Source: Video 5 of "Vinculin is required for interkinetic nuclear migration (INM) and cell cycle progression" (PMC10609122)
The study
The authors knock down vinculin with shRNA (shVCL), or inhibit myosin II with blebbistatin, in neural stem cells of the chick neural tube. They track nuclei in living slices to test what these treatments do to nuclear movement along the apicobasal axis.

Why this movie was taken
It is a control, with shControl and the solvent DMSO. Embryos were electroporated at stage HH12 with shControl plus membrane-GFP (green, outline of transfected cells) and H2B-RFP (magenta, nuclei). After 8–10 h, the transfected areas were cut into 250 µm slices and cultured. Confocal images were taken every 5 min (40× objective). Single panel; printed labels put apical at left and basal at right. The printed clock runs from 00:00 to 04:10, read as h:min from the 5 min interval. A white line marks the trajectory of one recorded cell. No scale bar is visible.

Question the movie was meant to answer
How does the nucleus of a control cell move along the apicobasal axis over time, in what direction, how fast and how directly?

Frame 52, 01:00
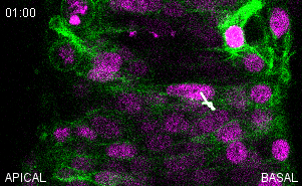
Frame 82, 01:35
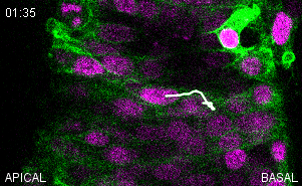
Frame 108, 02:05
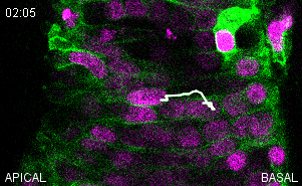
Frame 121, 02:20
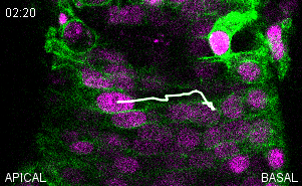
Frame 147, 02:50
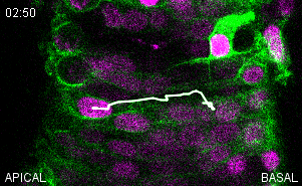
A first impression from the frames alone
Small H2B-RFP puncta stay on one apicobasal line but change position and number from image to image, possibly shuttling inside one column. Seen: one to several small, intense H2B-RFP bodies recur at nearly the same lateral level from 01:00 to 04:10. Their positions along the apicobasal axis differ between successive images, over a stretch of roughly one to two nuclear lengths. They lie in a column with little membrane-GFP or H2B-RFP, while nuclei nearby change depth much more slowly. The earlier notes reported that such bodies persist, but not this linear confinement or apparent mobility. Known: neuroepithelial cells can take up apoptotic debris, and microtubules run along their apicobasal axis. Inference: an unlabelled neighbour may have engulfed H2B-labelled debris and be moving the phagosomes both ways along its axis. Several static fragments entering and leaving focus would look similar, because individual puncta cannot be linked across 5 min.

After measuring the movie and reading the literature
DNA specks move along one column, in bursts
In a slice of chick neural tube, small specks of labelled chromatin, probably the remains of a dead cell, stay in one narrow column for over three hours, and the brightest appears to make one 40-minute burst of large back-and-forth moves along it; whether a living cell has swallowed and is carrying them was not tested.

First, what cannot be tested: these movies have no usable z information, no label on the host cell, no phagosome marker, and 5 min between images. Engulfment and motor transport are therefore inference.

What is seen is narrower than the first reader's wording. Small intense H2B-RFP specks lie in a lane almost free of membrane-GFP in 39 of 39 images from 60 to 250 min, spread three times more along the apicobasal axis than across it. They become bright at a jump in the recording, so their time of origin is unknown.

From 105 min exactly one bright body is present in 28 of 30 images. This favours one moving body over several blinking ones, though images are not independent and focus does vary. Its motion is not continuous. Nine steps between 180 and 220 min are all axial: about 43 px apical, 58 px basal, then 32 px apical by 225 min, with size and signal of the same order. Six flow-corrected steps exceed the 99th percentile of local nuclear steps, and all six are in this burst. The other 18 steps show no clear axial bias (9 along, 6 across) and resemble nuclear motion. At 60-100 min the brightest spot switches identity and proves nothing.

Two of five other movies give related cases. In Video 3, under blebbistatin, one body is the only bright spot in 37 of 40 images and makes 22 larger axial against 6 larger lateral steps, in a search window that favoured the axis. In Video 2 a body that drifts slowly for nearly five hours dims in green and gives way to red-only specks in a row, but a fixed spot persists in 17 of 25 later images. That supports the focus rival for part of the signal. Videos 4 and 7 are inconclusive and Video 6 was not measured.

The best explanation is debris of a dead cell inside an unlabelled neuroepithelial cell, moved along its axis in bursts (0.5). Fixed fragments changing focus (0.22) and debris pushed between cells (0.18) remain open.

The paper plots only nuclei in Figs 4 and 5, although debris spots are visible unmarked in Fig. 4 stills; no text on debris or phagocytosis was found. The nearest opened paper shows Müller glia degrading engulfed cells in an apical process; small phagosomes elsewhere move both ways at a similar pace. The authors' original z-stacks would settle the focus question; lysosome label, fast imaging and nocodazole would test the rest.

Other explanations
1. Fixed fragments moving in and out of focus: 0.22. For: V2 keeps a spot at x=87 in 17 of 25 images, with others beyond x=95 in 11 of 25; outside the burst the main body hardly moves (18 steps); summed signal varies. Against: one bright spot in 28 of 30 images; with independent flicker the best-case probability is 4e-7, but images are not independent (0.001 if 10 are) and a joint tilt of the slice could swap fragments; similar size and signal across the jumps.

2. Debris outside cells, pushed by neighbours or their processes: 0.18. For: host membrane not resolved. Against: burst steps exceed nuclear steps and reverse.

3. Carried by a motile phagocyte or by the very bright basal cell: 0.06. It has thin processes near the row; specks have no GFP.

4. Drift or display artefact: 0.04. Local nuclear flow subtracted; saturation alters brightness, not place. The apical debris body in the same movie steps at most 9 px, equally in both axes (11 steps).

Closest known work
Nearest, PMC10820749 (opened at passages): zebrafish Müller glia engulf dying cells and degrade some in an apical process, with LysoTracker and loss of YFP. Same: radial host, debris away from the cell body. Differs: differentiated glia, microglia present, no repeated axial shuttling in the passages read.

PMC5719076 (opened at passages): in macrophages small (1 µm) phagosomes move bidirectionally, about 30 nm/s, motion of small ones largely actin-based. Our largest net step is about 50 nm/s, same order. Differs: beads, macrophages.

PMC3485219: opened, no passage matched; abstract only. PMC13522565, PMC8085119: abstracts only, epithelial or blastomere clearance.

Left as new: apparent axial shuttling of chromatin debris in early chick neuroepithelium, in 1 body here and 1 in V3. No such report in 8 searches of openly licensed papers or in a ninth (39); papers outside that set were not searched.

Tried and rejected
Continuous shuttling throughout: rejected; large steps are confined to 180-220 min. Onset at 01:00: rejected, recording jump. V2 step SD of 15.4 px after break-up as particle speed: rejected, it mixes a fixed spot with others. GFP loss as proof of acidification: not accepted. 'Quiet' V3 body as static control: discarded, track followed background (median peak 27). V7 kymograph swamped by nuclei. Blebbistatin result as proof that myosin II is not needed: not accepted, one body.

